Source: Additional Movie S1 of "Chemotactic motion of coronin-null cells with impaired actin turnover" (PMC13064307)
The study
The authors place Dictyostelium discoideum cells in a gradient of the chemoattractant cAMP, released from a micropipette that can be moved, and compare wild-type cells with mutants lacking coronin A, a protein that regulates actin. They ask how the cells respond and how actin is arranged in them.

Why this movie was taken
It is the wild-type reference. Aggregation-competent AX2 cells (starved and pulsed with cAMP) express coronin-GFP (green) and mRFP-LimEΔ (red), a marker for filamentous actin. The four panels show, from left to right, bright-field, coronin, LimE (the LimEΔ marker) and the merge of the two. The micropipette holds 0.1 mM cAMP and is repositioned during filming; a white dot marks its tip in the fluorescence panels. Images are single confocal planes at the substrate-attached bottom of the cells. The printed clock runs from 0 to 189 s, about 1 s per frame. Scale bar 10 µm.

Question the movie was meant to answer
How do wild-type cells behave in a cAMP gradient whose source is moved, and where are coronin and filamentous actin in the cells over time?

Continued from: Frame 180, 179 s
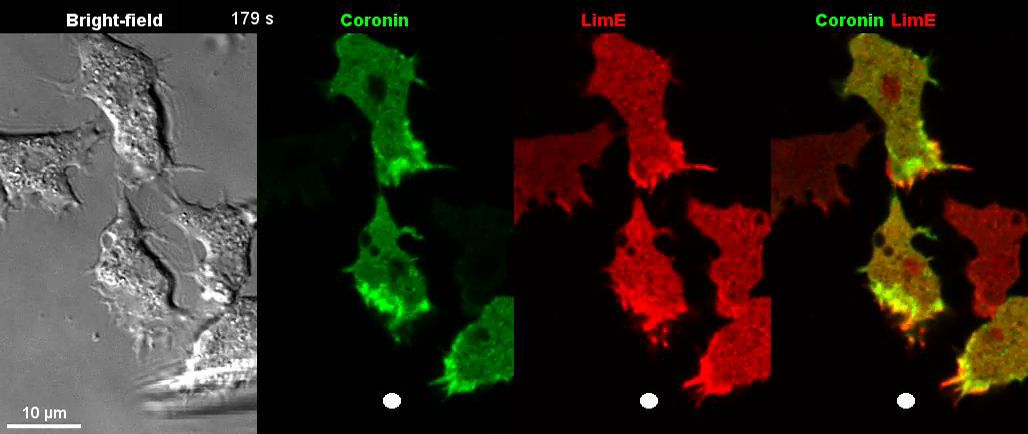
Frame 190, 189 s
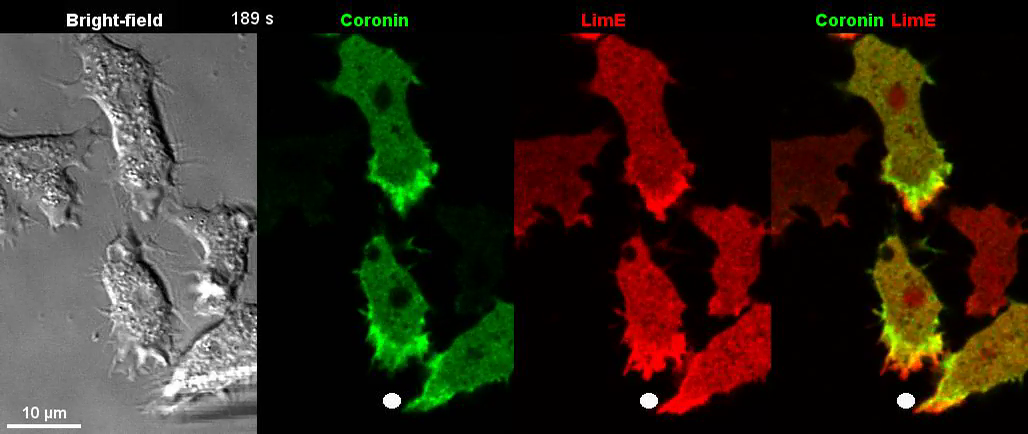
The cell now migrates as a whole toward the stationary source: its front gains about 4-5 µm and the rear pulls in about 5 µm, so its attached length hardly changes. About 3 µm of the rear's advance comes at 185-187 s, when the thin tail drops out of the footprint. Myosin II contraction has probably peeled it off, leaving coronin-bearing retraction fibres behind the cell and at the flank.

The front advances in two rounds. By 181-182 s the detached foci of 179 s join a LimEΔ-rich wedge, confirming touchdown, and coronin fills much of it by 184 s. Faint LimEΔ foci then appear further ahead and join the edge by 186-187 s. By 189 s LimEΔ-rich fingers lead a coronin-rich band, again consistent with coronin joining ageing filaments.

In the tail, the smaller voids disappear at 180-184 s as the largest doubles, leaving one void about 1.8 µm across, probably vacuoles fusing. Contractile vacuoles are known to gather at the rear of migrating Dictyostelium (PMC9344532).

The upper cell repeats the order of LimEΔ then coronin while its side spike disappears, advancing about 4 µm. The retreating tail stays ahead of it, so head-to-tail contact remains unproven. The cell beside the pipette extends a pointed pseudopod nearly to the tip, LimEΔ-rich first, with coronin spreading along it by 187-189 s.

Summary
A starved *Dictyostelium* cell keeps its polarity revisable. cAMP receptors probably bias Ras/PI3K and Arp2/3 activity toward the source, while myosin II probably contracts the opposite end. Until 52 s the cell crawls toward a source that stays ahead of it, with filamentous actin concentrated in front. After the pipette moves behind it (53-62 s), the old front loses LimEΔ within about 5 s and coronin a few seconds later. A flank protrusion forms but loses to one at the old tail, which by 99 s is the new front. That front weakens by 117 s, before the pipette returns to the first side by 125 s, and the footprint shrinks by about a third. Actin foci reappear at the original end by 133-137 s, and a pseudopod expands from it at 142-146 s. Actin assembly then shifts between front corners before the cell advances and pulls in its tail by 189 s. LimEΔ usually leads each protrusion, coronin follows within seconds, and both often decline behind the edge, consistent with network turnover.

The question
Partly answered. This wild-type cell turns toward a moved source by dismantling one front and building another, with roughly 15-40 s between pipette repositioning and a dominant new pseudopod (52, 99, 146 and 161 s). Filamentous actin and coronin are both enriched at the source-facing edge, in spikes and in retraction fibres. LimEΔ dominates the youngest tips, with coronin just behind (0, 99 and 189 s). On newly covered ground LimEΔ typically appears about 1-2 s before coronin, clearest in the 67 and 146 s protrusions and least clear in the 99 s front. The same order is known from actin waves, where coronin marks the back (PMC2851664). How far coronin causes disassembly is not shown. Only one cell is followed throughout, the focal plane shifts and sees only the underside, the gradient is not measured, and the mutant comparison lies outside this movie.

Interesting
1. New pseudopods often appear as separate actin patches that later join the cell (84-91, 154-182 s). The front may arch over the substrate and touch down before filling in. Fairly sure, because bright-field shows continuity in several cases. Test with fast 3D imaging plus reflection interference or TIRF.

2. The reversed front shrinks beside a neighbour by 117-121 s, before the pipette moves. Contact may locally suppress protrusion, the cells now crowding the tip may shield this one from cAMP, or the front may lift or pause spontaneously. Low confidence. Test by comparing pseudopod lifetimes with and without contact in a fixed gradient, with a Ras-GTP reporter.

3. A round void lacking both markers fills from about 113 to 136 s and collapses by 140 s; further voids fill from about 162 s and give way to one in the tail by 189 s, matching a clear vesicle in bright-field. LimEΔ persists in the separate, probable nucleus. The cycle suits a contractile vacuole, which in other work moves to the rear of migrating cells and may release cAMP there (PMC9344532). Here the first void lies mid-cell, while polarity is unsettled, and only the later one is at the rear. Fairly sure it is a vacuole, unsure about its positioning. Test with dajumin-GFP and track it through reversals.

